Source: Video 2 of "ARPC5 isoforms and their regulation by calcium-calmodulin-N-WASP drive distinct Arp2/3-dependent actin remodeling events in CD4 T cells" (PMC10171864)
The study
The authors use human CD4 T cells, mainly the Jurkat line, to ask how the Arp2/3 complex, an actin nucleator, controls actin polymerization in the nucleus and cytoplasm after T cell receptor stimulation and other stimuli.

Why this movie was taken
It is the solvent (DMSO) control for cells treated with the Arp2/3 inhibitor CK869. Jurkat cells stably expressing nuclear lifeact-GFP, a reporter that binds F-actin (grey; it also labels cytoplasmic F-actin), were pretreated for 30 min, then dropped onto a glass-bottom dish coated with anti-CD3 and anti-CD28 antibodies and filmed as they landed. Single panel, live spinning-disk confocal, one image every 30 s. The printed clock runs from 01:30 to 19:00, apparently min:s. Scale bar 5 µm. Z-stacks were taken; whether this is a projection or a single plane is not stated.

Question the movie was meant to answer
Does the F-actin signal or cell shape change after a cell meets the stimulatory surface, and if so where, when and for how long?

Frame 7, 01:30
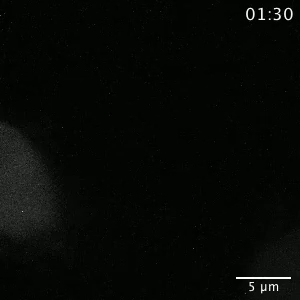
Jurkat CD4 T cells are settling onto glass coated with antibodies that mimic an antigen-presenting cell: anti-CD3 engages the T cell receptor complex and anti-CD28 supplies costimulation. In T cells generally, this triggers kinase signalling through LAT and SLP-76 to Vav, Rac and WAVE2, and also to WASP. These activate the Arp2/3 complex, which nucleates branched actin that spreads the cell against the surface and builds a peripheral actin ring. Arp2/3 can also act in the nucleus, where earlier work described a brief burst of filaments soon after stimulation. Nuclear lifeact-GFP should report both pools, and because these cells received only DMSO, their Arp2/3 should be uninhibited, giving the reference timing for CK869-treated cells.

The stimulatory surface is empty through 00:30, so cells can be timed from their arrival. A very dim cell appears at a field corner by 01:00, and a brighter one, cut off by the field edge, by 01:30. The brighter cell carries a smooth signal about 10 µm tall, probably unbound or monomer-bound reporter in its nucleus, with only a faint, ragged skirt of cytoplasm 1-2 µm wide. Neither cell shows filaments, a bright rim or a broad lamellipodium. Defocus could hide fine filaments, so I can't call these cells unstimulated, only not visibly spread.

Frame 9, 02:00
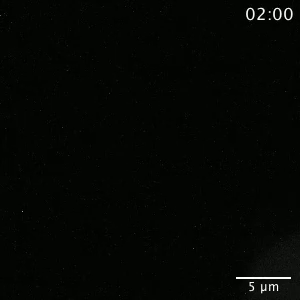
The first Jurkat cell was probably never anchored to the antibody-coated glass: within 30 s its reporter signal has vanished from the field, leaving no footprint, retraction fibres or actin-rich fragment. To leave sideways, it had to move about 6 µm, faster than Jurkat cells usually crawl, so passive drift in the medium is likelier than motility. It may instead have risen out of the imaged depth. Actin disassembly would not explain the loss, since lifeact-GFP released from filaments would remain in the cell as a diffuse haze. A general focus shift is also unlikely, because the cell in the opposite corner is as visible as before.

That second cell has kept its position, its faint, smooth edge and its brightness since 01:00, with no filaments or spreading rim. It may lie mostly above the focal plane, or it may simply express little reporter; a cell still sinking into focus would be expected to brighten, and this one has not. Neither a nuclear nor a cytoplasmic actin response can be timed yet.

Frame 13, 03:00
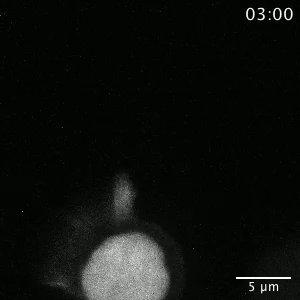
A Jurkat cell has come down into the imaged volume between 02:30 and 03:00, giving the first well-resolved view of both reporter pools. Its arrival within one frame interval fits settling from the medium rather than crawling. The nucleus, about 8 µm across, is packed with lifeact-GFP, while only a thin, dim shell marks the surrounding cytoplasm, as expected for a nucleus-targeted reporter. The nuclear signal is nearly even, with no distinct filaments, so most of it is probably unbound or monomer-bound reporter; this brightness is not itself evidence of polymerization.

The cytoplasm is already asymmetric: a blunt protrusion about 4 µm long reaches beyond the shell, and a fainter lamella-like flank carries a short, brighter streak, probably an F-actin-rich fold or ruffle. Arp2/3-driven branching could build these on contact with anti-CD3/CD28, but the cell may have arrived with them, so I can't yet attribute them to receptor signalling. Contact most likely falls at or just before 03:00.

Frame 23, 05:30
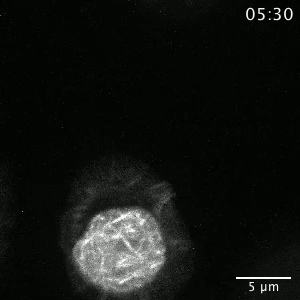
The Jurkat nucleus has now assembled an actin filament network. Its lifeact-GFP signal stays even through 04:00, turns patchy by 04:30, forms short rods by 05:00 and resolves into a mesh by 05:30, with some filaments 2-3 µm long. Darker gaps between them suggest that reporter moved from the diffuse pool onto filaments. If contact came near 03:00, the nucleus lagged by 1-1.5 min. Earlier T cell work linked such a burst to nuclear calcium and Arp2/3; this control only shows that it occurs in DMSO. Filaments lying over the nucleus can't be fully excluded if this is a projection, but they fill its outline and far outshine the cytoplasm.

The cytoplasm acted first: its flank opened into a ribbed, ruffling fan by 03:30-04:00, probably driven by Arp2/3 branching. Its points then drew in, leaving a rounder, dim skirt by 05:30, so one-sided protrusion gave way to more even spreading just as the nuclear filaments grew.

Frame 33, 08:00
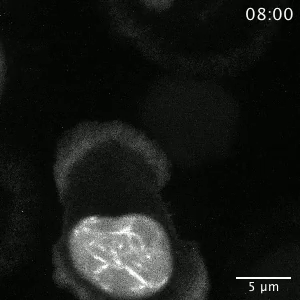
The nuclear actin network is now coarsening and coming apart. Its dense mesh holds through 06:30, then becomes fewer, thicker filaments by 07:00-07:30; by 08:00 one long bundle, some branches and puncta remain against a more even reporter background. Short filaments have probably depolymerized, perhaps through cofilin, while bundled ones last longer, though a focal shift could hide some. Visible filaments have so far lasted 3-3.5 min.

The cytoplasm meanwhile organizes a broad outer F-actin ring by 06:00-06:30, the classic spreading-synapse pattern, in which Arp2/3 branching probably feeds the edge. Inside it, faint concentric arcs cross the dim zone between ring and nucleus at 06:00-07:00 and are gone by 07:30. They resemble the formin-built, myosin-decorated arcs known from Jurkat synapses (PMC5560663), but myosin and formins are not labelled here. The ring then thins along one flank by 07:00 and the other by 08:00, leaving a waist between a distal arc, still creeping outward, and arcs beside the nucleus. Local loss of branching or adhesion, with contraction, could explain this.

The nucleus lengthens from about 8 to 9.5 µm by 07:00, while filaments still fill it, and becomes indented toward the lobe, suggesting flattening or cytoskeletal load. A neighbouring cell shows a similar broad ring, so this is not unique to one cell.

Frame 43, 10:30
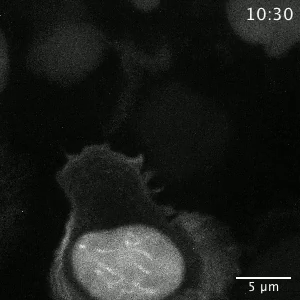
The Jurkat cell is shifting its protrusion from the distal lobe to the side of the nucleus. The distal F-actin arc ruffles at 08:30, then loses its broad band by 09:00, when the edge pulls back about 2 µm; by 10:30 it has lost about 3 µm and has a thin, toothed margin. The teeth are probably points still held by adhesions or bundled actin while the membrane between them retracts. Meanwhile a lamella beside the nucleus fans out almost 3 µm, mostly after 09:00, perhaps because Rac-WAVE2-Arp2/3 activity or actin monomer has been redistributed. A dense F-actin streak along the opposite flank by 10:30 could be a contractile bundle or folded edge.

The nuclear network keeps fading: the long bundle thins after 09:00, leaving short, dim segments in an even reporter pool. Overall nuclear signal falls by only about a tenth while the filament pattern loses over 40% of its contrast, so bleaching is an unlikely cause. Filaments have now lasted at least 5.5 min, with a long tail beyond the dense phase. The nuclear indentation has eased, yet the nucleus has lengthened further, to about 10 µm, so it is being reshaped rather than simply unloaded.

The neighbour's broad ring loses one side by 09:30 and is broken by 10:30. The long strand then crossing toward the distal lobe may belong to another cell settling there.

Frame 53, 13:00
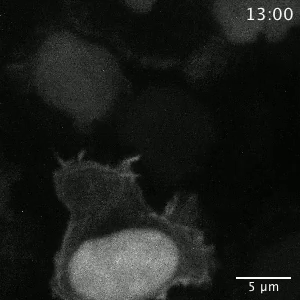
The nucleus has now ended its actin burst. The remaining short filaments thin out from 11:00, only a few faint ones survive at 12:00 and fragments at 12:30, and by 13:00 the lifeact-GFP is even again. From the first rods at 05:00, the response lasted about 7.5 min: a dense phase, then a slow tail, probably as depolymerization outpaced nucleation. The cytoplasmic edges stay sharp, so defocus is a poor explanation.

Cytoplasmic actin remains dynamic, so the two pools have separate time courses. The lamella beside the nucleus becomes ribbed by 11:30, retracts into ruffles at 12:00 and a long, dense fold at 12:30, then flattens again by 13:00, ending about 2 µm short of its earlier reach. Protrusion is probably alternating with lost adhesion and contraction. The opposite flank's streak disperses by 11:30, suggesting a transient fold or bundle. The distal lobe retreats about another 1 µm, leaving spikes that are probably retraction fibres.

A brighter cell arrives near the distal lobe by 11:00, extending thin processes but showing no clear nuclear mesh.

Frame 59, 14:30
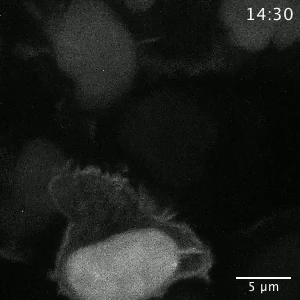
The Jurkat cell keeps remodelling its cytoplasmic actin after the nuclear burst has ended. Lifeact-GFP in the nucleus stays almost even through 14:30 and no mesh re-forms, so this cell has made one nuclear pulse so far, not a sustained network.

The lamella beside the nucleus raises a straight, F-actin-rich spike or fold about 3 µm long at 13:30, which shrinks to a clump by 14:00. The lamella itself widens by about 0.5 µm, then pulls back about 1 µm by 14:30, when it has a dim interior, a sharper actin rim and a strand reaching the nuclear edge. This could mean less broad branched actin and more cortex and bundles, perhaps under myosin tension; the strand could be coupled to the nucleus or simply be a membrane fold.

The distal lobe loses its long spikes and gains short ruffles that spread down the flank toward the lamella, so its edge is still active despite slight net retraction.

Another, smoothly labelled cell arrives beside the lobe from 13:30, while the upper neighbour's cell body or nucleus shifts about 3 µm, still trailing thin processes.

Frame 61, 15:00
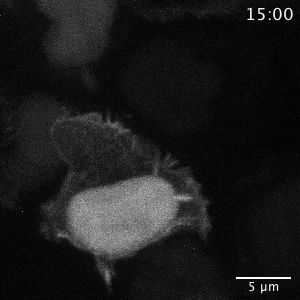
The Jurkat cell is again extending its cytoplasmic edge while its nucleus stays quiet. Nearly everything in the field shifts about 5 µm together, so this is the stage or field being moved, not migration.

Relative to the nucleus, the flank opposite the lamella changes most: its smooth cortical strip becomes a ruffled lamella reaching about 1 µm outward within 30 s, as renewed Arp2/3 branching would produce. The lamella's sharp rim also breaks into ruffles, weakening the idea of a lasting switch to cortex and bundles. Its strand to the nucleus shortens by about half and no longer reaches the rim, while another appears at the lamella-lobe junction; both fit transient folds or bundles better than a stable nuclear tether. The distal lobe is nearly unchanged.

The shift exposes a roughly 3 µm F-actin-rich spike beyond the nucleus, possibly a retraction fibre; it was outside the field before, so its origin can't be dated. No nuclear mesh has re-formed.

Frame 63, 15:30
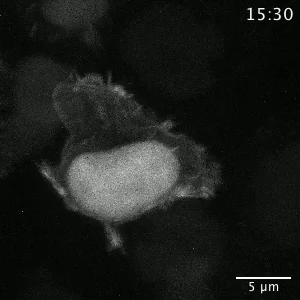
The Jurkat cell keeps turning over its cytoplasmic edge while its nucleus stays free of filaments. The field has again moved as a whole, by about 3 µm, so I judge changes relative to the nucleus.

The renewed protrusion opposite the lamella was brief: within 30 s its ruffles collapse into a dense, straight F-actin fold or bundle 3-4 µm long, probably as the membrane folded back or contracted. The lamella does the reverse. It loses its pointed corner and widens by about 1 µm into a ruffled fan, as local Arp2/3 branching could produce, with dense actin along one straight margin. Both nuclear-edge strands are largely gone, which further supports transient folds.

The spike beyond the nucleus becomes blunter and forked, and its base shifts slightly, so a small active protrusion now seems likelier than a passive retraction fibre. The nucleus regains a shallow dent facing the distal lobe, whose outline barely changes, so nuclear shape can vary without a new actin burst.

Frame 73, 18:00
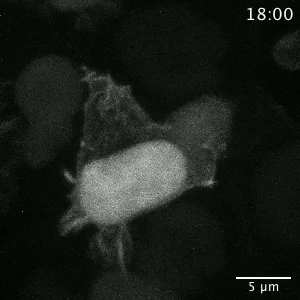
The Jurkat cell is moving its protrusive activity to the side of the nucleus opposite the distal lobe. The forked spike widens by 16:00 and opens into a thin fan by 16:30. By 17:00 it has become a long curved F-actin fold, which splits into two diverging ridges at 17:30 and then loops, a veil and a thin spike. This supports active protrusion over a retraction fibre: branched actin probably opened the sheet, then folding or bundling took over.

The older edges end up contracted. The lamella beside the nucleus first reaches about 1 µm further by 16:00-16:30, then pulls back about 2 µm, and the lobe narrows by about 3 µm. Both end with straighter margins between pointed corners, as expected of membrane under tension between remaining adhesions.

A smooth, rounded body about 6 µm across appears at the cell margin beside the lamella within 30 s, at 16:00. It holds its size to 17:30, overlaps the lamella, then shrinks by about a third by 18:00 with its base still at the margin. It is only modestly brighter than the lamella, so a large bleb filling with cytoplasm and then being drawn in is plausible; another cell's nucleus settling against this one would look similar.

The nucleus lengthens slightly, to almost 11 µm, and its dent eases without filaments re-forming, so there is still no second pulse 5 min after the burst ended.

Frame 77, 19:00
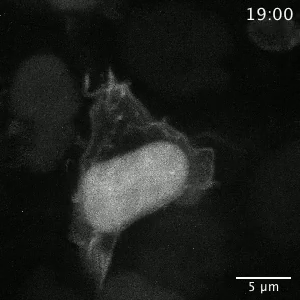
The Jurkat cell ends the movie with active, uneven cytoplasmic actin and no renewed nuclear network. On the side opposite the distal lobe, the separate loops and veil merge by 18:30 into a tapered sheet about 5 µm long. Its F-actin ridges converge on the tip, probably protruded membrane gathered into bundles. The nucleus shifts slightly the same way, while the lobe pulls in by about 1 µm and leaves two upright spikes, probably retraction fibres. The side lamella is now a small, actin-rimmed square under apparent tension.

The smooth body beside the lamella shrinks steadily toward the cell and is gone by 19:00. At 18:30 smooth signal also fills the lamella up to its actin rim, and at 19:00 an F-actin-lined margin closes the place where the body stood, with a small smooth patch on the lamella's other side. Retraction into the cell makes a bleb the likelier reading, with actin rebuilding the cortex, though another cell drifting out of the imaged depth remains possible.

A partly visible neighbour at the field edge carries mottled, rim-bright signal, which could be nuclear filaments or cortical actin; too little of it shows to decide. In the main nucleus, two faint puncta appear only at 19:00, too little to call polymerization. This DMSO cell therefore shows one nuclear pulse, with no second 6 min later, while its edge never settles.

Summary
In T cells, anti-CD3/CD28 engagement is known to drive Arp2/3-dependent actin branching. Here one DMSO-treated Jurkat cell came into view at about 03:00, on a surface that had been empty at the start, with an even nuclear lifeact-GFP signal and an asymmetric cytoplasm. Its cytoplasm acted first, opening a ruffling fan by 03:30-04:00 and rounding into a skirt. The nucleus was still even at 04:00, turned patchy at 04:30, formed rods at 05:00 and a dense mesh by 05:30, so filaments began 1-1.5 min after the cell appeared and filled the nucleus by 2.5 min. The mesh was most contrasted at about 06:00, coarsened into fewer, thicker filaments, then faded; the last fragments were seen at 12:30, probably as depolymerization overtook nucleation.

The cytoplasm built an F-actin ring at 06:00-06:30, with faint concentric arcs inside it until 07:00. The ring broke into a distal lobe and side arcs by 08:00. Lamellae, folds and spikes then kept turning over, and a large smooth body, probably a bleb, stood beside the cell from 16:00 to 18:30. By 19:00 the lobe and side lamella had contracted, a tapered sheet extended on the opposite side, and the elongated nucleus had not refilled with filaments.

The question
Partly. Yes, in this cell both F-actin and shape change. Nuclear filaments are clearest at 05:00-07:00 and last about 8 min (04:30 to 12:30), with no second pulse in the next 6 min. Cytoplasmic F-actin and shape change from 03:30 to 19:00: ring at 06:00-06:30, lobe by 08:00, then shifting protrusions.

The movie does not show the moment of contact, so the lag is approximate. Only one cell is well resolved, filaments lying over the nucleus can't be fully excluded, and with no unstimulated surface or CK869 here, neither receptor dependence nor Arp2/3 dependence is tested by this movie alone. Companion movies help a little. A DMSO Jurkat cell meeting an antigen-loaded B cell (Video 1) also makes transient nuclear filaments. A CK869-treated cell on the same kind of surface (Video 4) keeps an even nucleus for 12 min after landing and forms no comparable broad ring, yet still makes spikes, folds and a broad sheet. That fits Arp2/3 acting in the mesh and ring, but late protrusions can't be credited to Arp2/3 on shape alone. CK869 also spares complexes containing Arp3B (PMC11316031), and each comparison is one cell.

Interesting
1. The nuclear mesh coarsens before it disappears, leaving one long bundle at 08:00. Bundling may protect some filaments from severing, perhaps by cofilin. I am fairly sure of the sequence but not the mechanism. Faster z-stacks with cofilin or bundling proteins perturbed would test it.

2. The nucleus lengthens from about 8 µm at 05:30 to 9.5 µm at 07:00, 10 µm at 10:30 and 11 µm at 19:00, so about two thirds of the change comes while filaments are still visible; losing the mesh can't be what starts it. In activated naïve T cells, nuclear elongation requires actin polymerization (PMC3532443), so spreading or cytoplasmic tension is a likely cause, and the mesh itself could contribute. The shape change is clear, though rotation could add to it; the cause is a guess. Myosin inhibition, lamin imaging and 3D volume measurements would separate these.

3. Protrusion moves between sites, and the sheet opposite the lobe grows as the lobe and side lamella shrink. Competition for actin or its activators, or membrane tension, could link them. Confidence is moderate for one cell. Imaging WAVE2 with a tension probe, or locally activating Rac, would test it.

